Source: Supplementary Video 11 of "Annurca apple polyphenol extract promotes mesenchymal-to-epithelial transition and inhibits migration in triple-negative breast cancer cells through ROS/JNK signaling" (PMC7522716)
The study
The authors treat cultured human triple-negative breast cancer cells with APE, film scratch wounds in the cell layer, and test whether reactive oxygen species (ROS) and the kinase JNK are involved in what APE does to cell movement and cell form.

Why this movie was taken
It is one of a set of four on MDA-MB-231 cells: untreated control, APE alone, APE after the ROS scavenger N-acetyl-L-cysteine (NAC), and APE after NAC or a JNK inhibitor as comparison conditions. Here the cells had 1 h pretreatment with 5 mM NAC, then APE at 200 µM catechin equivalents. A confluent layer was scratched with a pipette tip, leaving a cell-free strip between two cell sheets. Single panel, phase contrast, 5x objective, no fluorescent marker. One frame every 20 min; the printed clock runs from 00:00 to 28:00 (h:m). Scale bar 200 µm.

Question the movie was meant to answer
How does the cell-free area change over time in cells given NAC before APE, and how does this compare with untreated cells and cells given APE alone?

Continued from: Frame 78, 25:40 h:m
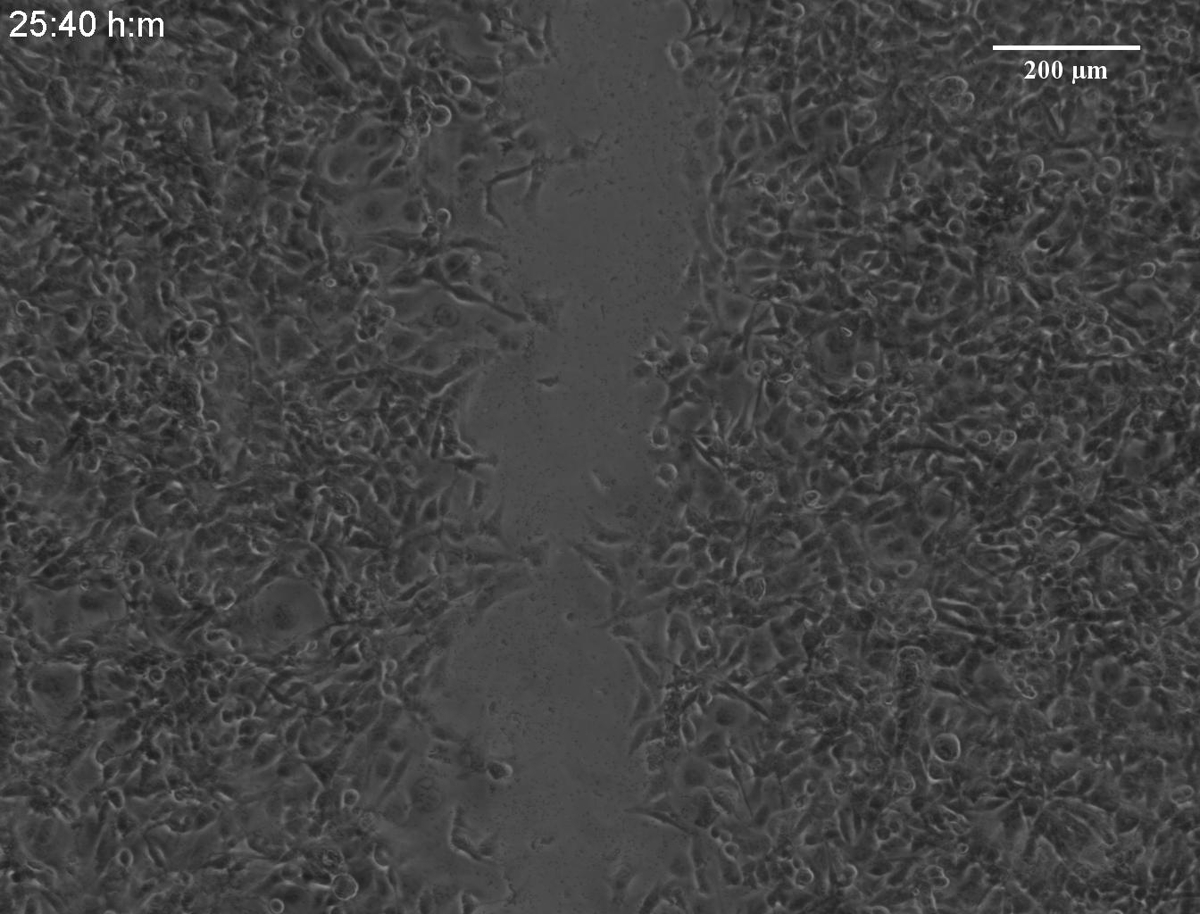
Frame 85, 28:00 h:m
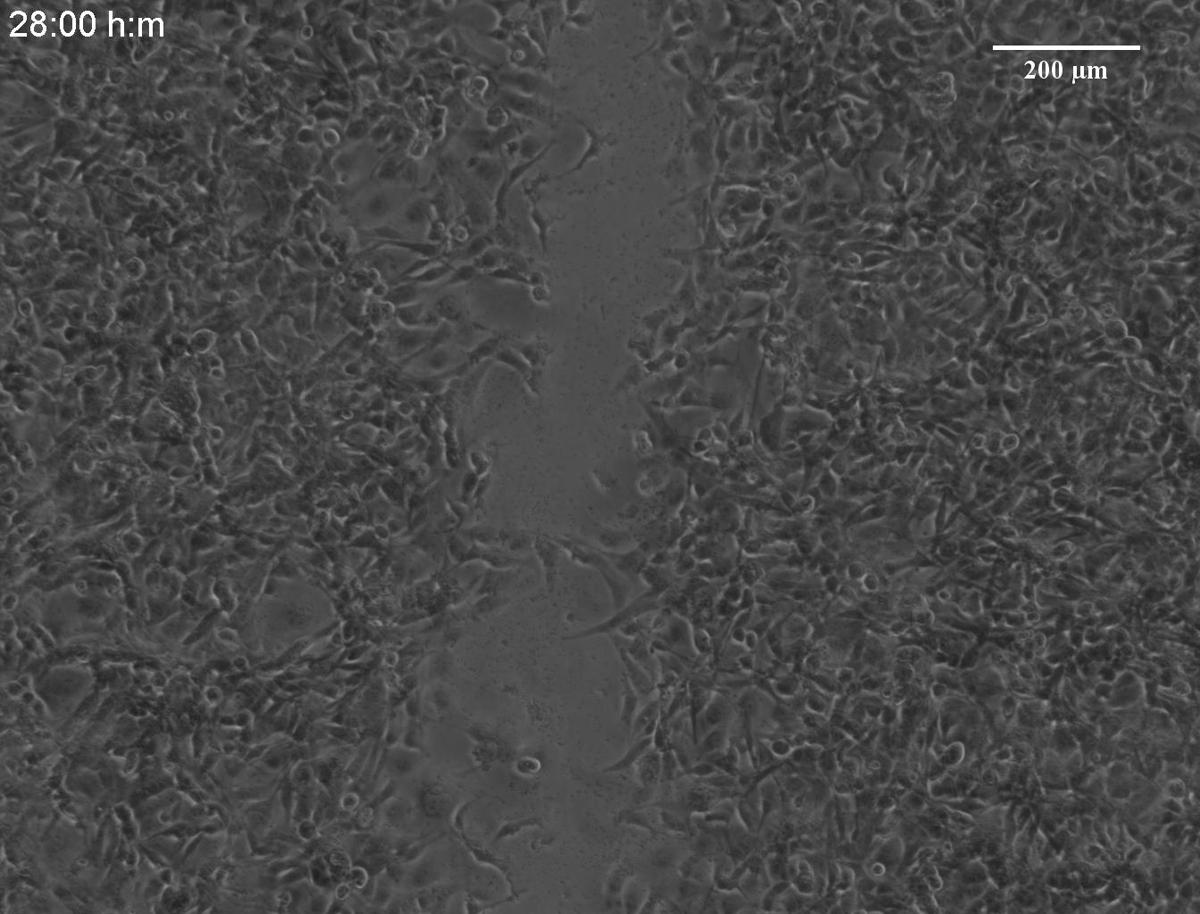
The two sheets have now met at one point: leaders that were about 40 µm apart were almost touching at 26:00, formed a continuous-looking bridge by about 27:20, and held it to the end, dividing the wound into two openings. The step to 26:00 shows more change than a usual 20 min, so recording may have paused there. The bridge's fairly straight upper edge suggests cells stretched under myosin tension, although phase contrast cannot show whether they have formed junctions.

Elsewhere the mean gap is roughly 170–200 µm, so the edge still advances about 5–6 µm/h. The long leader rounded at 26:40 and was a pair of small round cells from 27:20, so it most likely divided, giving up its stretched form while a smooth area, probably a broad, thin lamella, filled the space beside it. The chain's tip cell held position but fanned out, and cells behind it elongated along the margin. The bay below the bridge has hardly narrowed, though a spindle sends a process into it, so contact has not yet zipped the edges together. The giant cell deep in the sheet that had rounded is still round, more than two hours on.

Over 28 h, NAC-plus-APE cells closed roughly three quarters of the gap, without widespread loss. Sustained motility fits protection by NAC, but proving it requires the untreated and APE-only movies.

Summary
MDA-MB-231 cells close a scratch by crawling: edge cells that lose neighbours probably polarise through Rac-driven actin protrusion, grip the substrate and pull up their rears, while followers move in behind them. Given NAC and then APE, both sheets began with crowded, polygonal margins about 710–725 µm apart (00:00). By 03:40 the gap was near 600 µm and interior cells had become spindles; by 07:20 it was about 480 µm, each margin having advanced about 15–17 µm/h. Advance fell to about 9 µm/h by 11:00 and to 6–7 µm/h by 14:40, when many interior cells were shorter and more polygonal again. From then on, advance held near 5–8 µm/h, carried by pointed leaders and short chains that took turns. Some leaders divided: the chain's tip cell at 20:00 and probably the long leader at about 27:20, while a pair near the lower margin became four at 21:40. Opposing leaders were nearly touching at 26:00 and joined by about 27:20, dividing the wound in two. The remaining gap averages 170–200 µm, and neither sheet broke down.

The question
The cell-free area shrank throughout, by roughly three quarters in 28 h, fastest before about 07:20. In the companion movies, measured the same way, untreated cells closed a 570–580 µm gap almost completely, while APE-only cells closed 56–59% of a gap over 1,000 µm wide. As a percentage, NAC plus APE therefore lies between them, as rescue predicts. But the wounds started at different widths. Between 11:00 and 22:00 margins advanced about 10 µm/h untreated, 7 with NAC plus APE and 7 with APE alone; before 07:20 the untreated margins were the slowest. In absolute speed these fields show no clear NAC rescue. With one field per condition, no NAC-alone control and probable recording pauses (near 02:00, 20:00 and 26:00), the cause stays open. Earlier work on these cells found that NAC prevented APE's ROS-linked G2/M arrest and cell death (PMC6736874). Overall: closure answered, protection of movement only partly.

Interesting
First, cells deep in both sheets elongated within hours, then partly reverted. A similar rise and fall in local cell alignment occurs with APE alone and after the JNK inhibitor, and less clearly in untreated cells, so a specific NAC effect is unlikely. I am fairly sure of the sequence, unsure of the cause. Unscratched wells and fresh APE midway would test it.

Second, leadership was temporary, and the bay below the bridge barely narrowed. Division explains at least one leader's pause; lost adhesion or weak junctions may explain others. Laser ablation of leaders, traction-force microscopy and cadherin imaging would test it.

Third, very large, flat cells sit in the sheets, in untreated cells too, so treatment is not needed to make them. One near the bridge moved only about 30 µm after 14:40; another rounded up by about 25:20 and stayed round to the end. An ordinary-sized cell stayed round from about 13:00 to 20:00, then became a lobed cluster. This may be mitotic trouble that NAC did not prevent, but that is a guess. DNA and cyclin B imaging in all four conditions would test it.

